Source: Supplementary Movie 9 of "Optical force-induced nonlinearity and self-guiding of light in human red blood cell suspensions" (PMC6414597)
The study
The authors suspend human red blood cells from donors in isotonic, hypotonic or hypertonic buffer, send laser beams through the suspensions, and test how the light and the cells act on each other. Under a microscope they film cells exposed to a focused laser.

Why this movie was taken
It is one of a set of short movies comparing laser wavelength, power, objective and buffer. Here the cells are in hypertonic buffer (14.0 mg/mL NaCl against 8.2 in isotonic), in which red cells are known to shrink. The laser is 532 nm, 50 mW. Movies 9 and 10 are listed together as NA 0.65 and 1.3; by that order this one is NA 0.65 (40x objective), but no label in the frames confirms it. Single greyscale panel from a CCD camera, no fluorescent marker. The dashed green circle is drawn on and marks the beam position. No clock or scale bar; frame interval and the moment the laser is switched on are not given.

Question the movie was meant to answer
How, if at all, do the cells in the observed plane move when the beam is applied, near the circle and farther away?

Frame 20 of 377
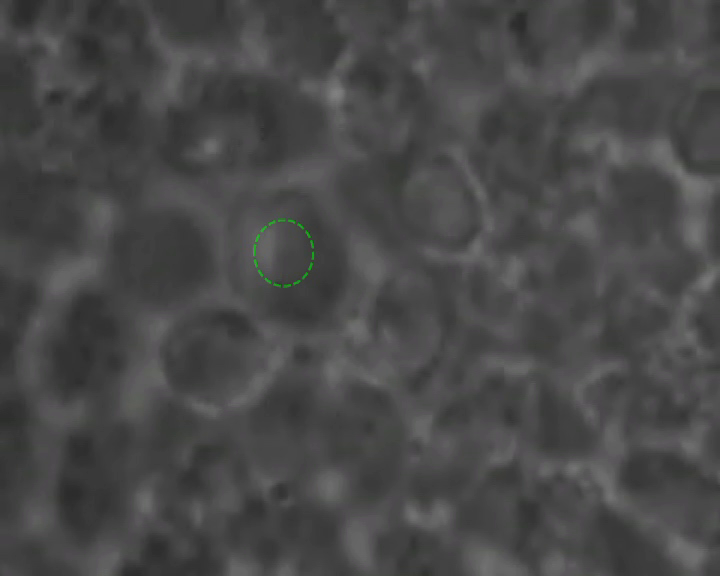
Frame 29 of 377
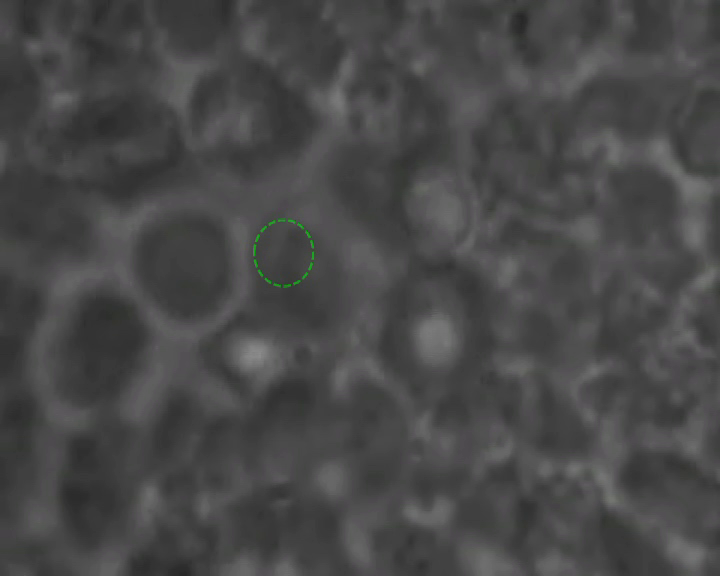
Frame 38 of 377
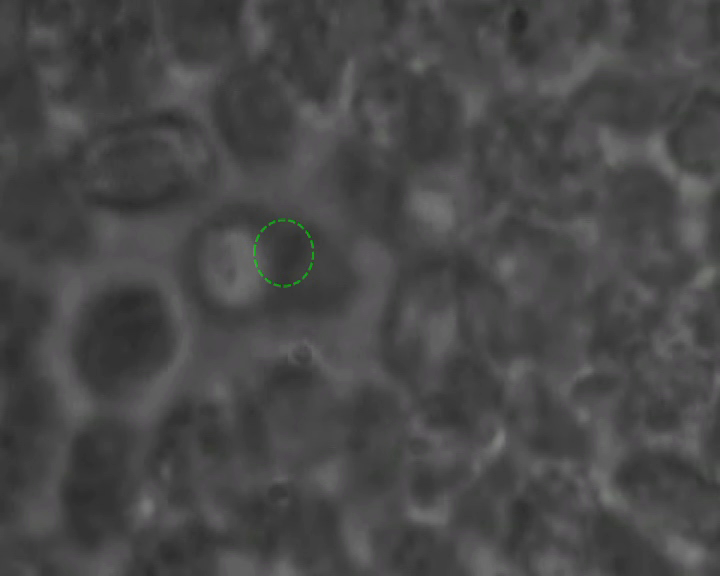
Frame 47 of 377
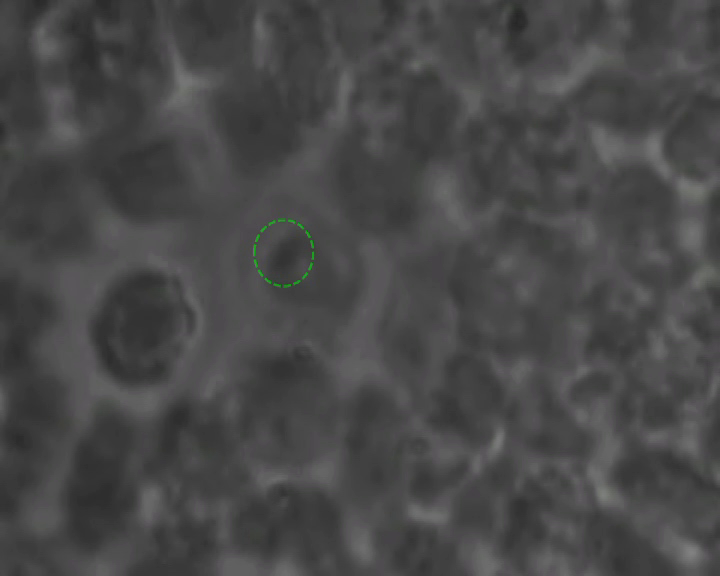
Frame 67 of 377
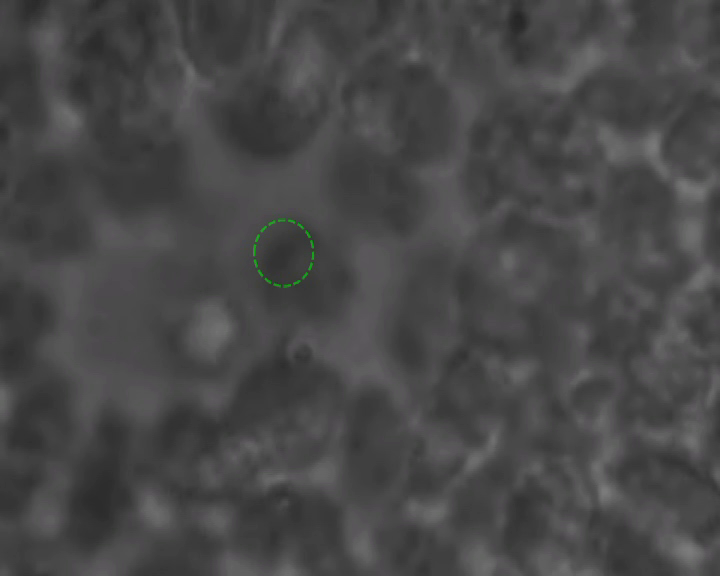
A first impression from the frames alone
Cells leave the observed plane in a repeated optical sequence, mostly before reaching the marked focus. Seen: successive cells go from even dark disc to sharp or notched rim, then compact bright centre, then fade to bare buffer. This happens at about frames 38-74 beside the beam and 95-137 below it. Only one cell (frames 38-47) is seen sliding into the circle. Established: a haemoglobin-rich cell acts as a lens, so its contrast reverses when it moves through focus. Inference: axial displacement is the commoner outcome and works at least a cell diameter outside the spot, so the effective force field is wider than the circle suggests. Spread light and converging or rising buffer flow both fit.

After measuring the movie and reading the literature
Laser clears blood cells before they reach it
Near a green laser spot, seven of fourteen followed red blood cells briefly lit up and faded from view without reaching the marked circle; the paper already reports that the beam pushes cells out of view, but not where they leave.

What cannot be tested comes first. The movie has no depth measurement, focus calibration, clock or visible laser-on moment, and the cleared area held no usable flow tracer. The cause of the motion is therefore inferred.

The movie shows a dense layer of shrunken red cells around a drawn beam mark. Its 377 frames hold about 80 distinct pictures. I followed 14 changing cells chosen by eye. Seven brighten in the centre and fade outside the circle; two reach the circle. Three leave flat, bare buffer. The other four fade over underlying cells, so their exit is less certain. The full order, dark disc, rim, bright centre, fade, is seen in three, one of which fades inside the circle; a fourth shows it from the rim on. Five do not fit: two become bright slits, two only blur, and one changes in the reverse direction. So the first reader's order is real but is not the general rule.

The clearest cell rises from grey 48 to 136 and falls to the buffer level of 74 while moving from 180 to 107 px from the beam; a second moves from 148 to 120 px. A cell is about 98 px wide. Not every cell moved inward: one went slightly outward. The far field stays in focus and in place.

The best reading is axial movement out of the depth of field, with the cell acting as a lens on the way. Optical force and fluid flow remain nearly even: early inward drift at all radii favours flow, though that measure is weak. Tilting is seen in two cells. Lysis is unlikely, with no ghosts seen; the paper's damage test used hypotonic buffer. The circle is not a beam map, so motion outside it does not prove an unusually wide field.

In other movies, clearing is clear in one of five, Movie 10, but the full order outside the circle in none. A weak form at 960 nm in Movie 8 counts against a purely 532 nm effect.

The paper already reports cells pushed out of the plane and calls it self-cleaning. The figures opened give no exit positions. Beads near a trap are known to travel in a cone with axial motion off axis (PMC10623636). What remains is a modest detail and one practical point: texture scale is 69 px here and in Movie 7, against 25-28 px in Movies 10 and 8. Movie 9 was probably taken at NA 1.3, although the paper ties ejection to NA 0.65. The original file records would settle this.

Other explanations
1. Fluid flow from heating or from cells dragging each other: about 40% as main driver. For: inward drift in all bins to 330 px early on, -0.6 to -2.1 px per distinct frame; haemoglobin absorbs at 532 nm, more so in hypertonic buffer. Against: later epochs near zero; optical flow is unreliable while contrast reverses. Untested: no tracer.
2. Turning edge-on: seen in 2 of 14 (J, K); I also has an elongated bright centre. About 15% as the cause for B, F, G. Against for F and B: compact bright centre and complete disappearance. Tilt and axial motion can coexist.
3. Lysis: under 5%. No ghost outline; F moves before it fades. Fig. S4 shows no damage at 450 mW, but in hypotonic buffer.
4. Refocus, drift or splice: under 3%.

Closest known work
Nearest opened besides the source: PMC10623636 (passages). 3D tracks of 200 nm beads gathering at a trap along a shallow cone, with axial motion outside the focus and hydrodynamic coupling. Same: combined radial and axial motion off axis. Different: tiny beads, depth measured, beads end at the trap.
Source PMC6414597 (passages): same movie, same axial clearing, same proposed cause. Different: says cells go to the focus first; no positions.
Abstract openings only: PMC13671685 and PMC9867239 (models of red cell trapping; the former finds axial confinement weaker), PMC7644619 (laser-driven convection moving cells), PMC9391334 (waveguide in sheep red cells).
Left as new: exit positions for 7 followed cells in one movie, and the probable objective label reversal.

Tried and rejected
Tracers in the bare area: none usable. Automatic event detector: missed G, not used for rates. Radial optical flow in Movie 9: inward first, near zero or slightly outward later; weak evidence only. Claim that cells always move inward: dropped, C moved slightly outward. Claim of one repeated optical order: narrowed to 3 of 14, or 4 with B. Speeds across movies: no clock or scale. Whole-field focus change: rejected. Searches on red cells as lenses: nothing relevant.

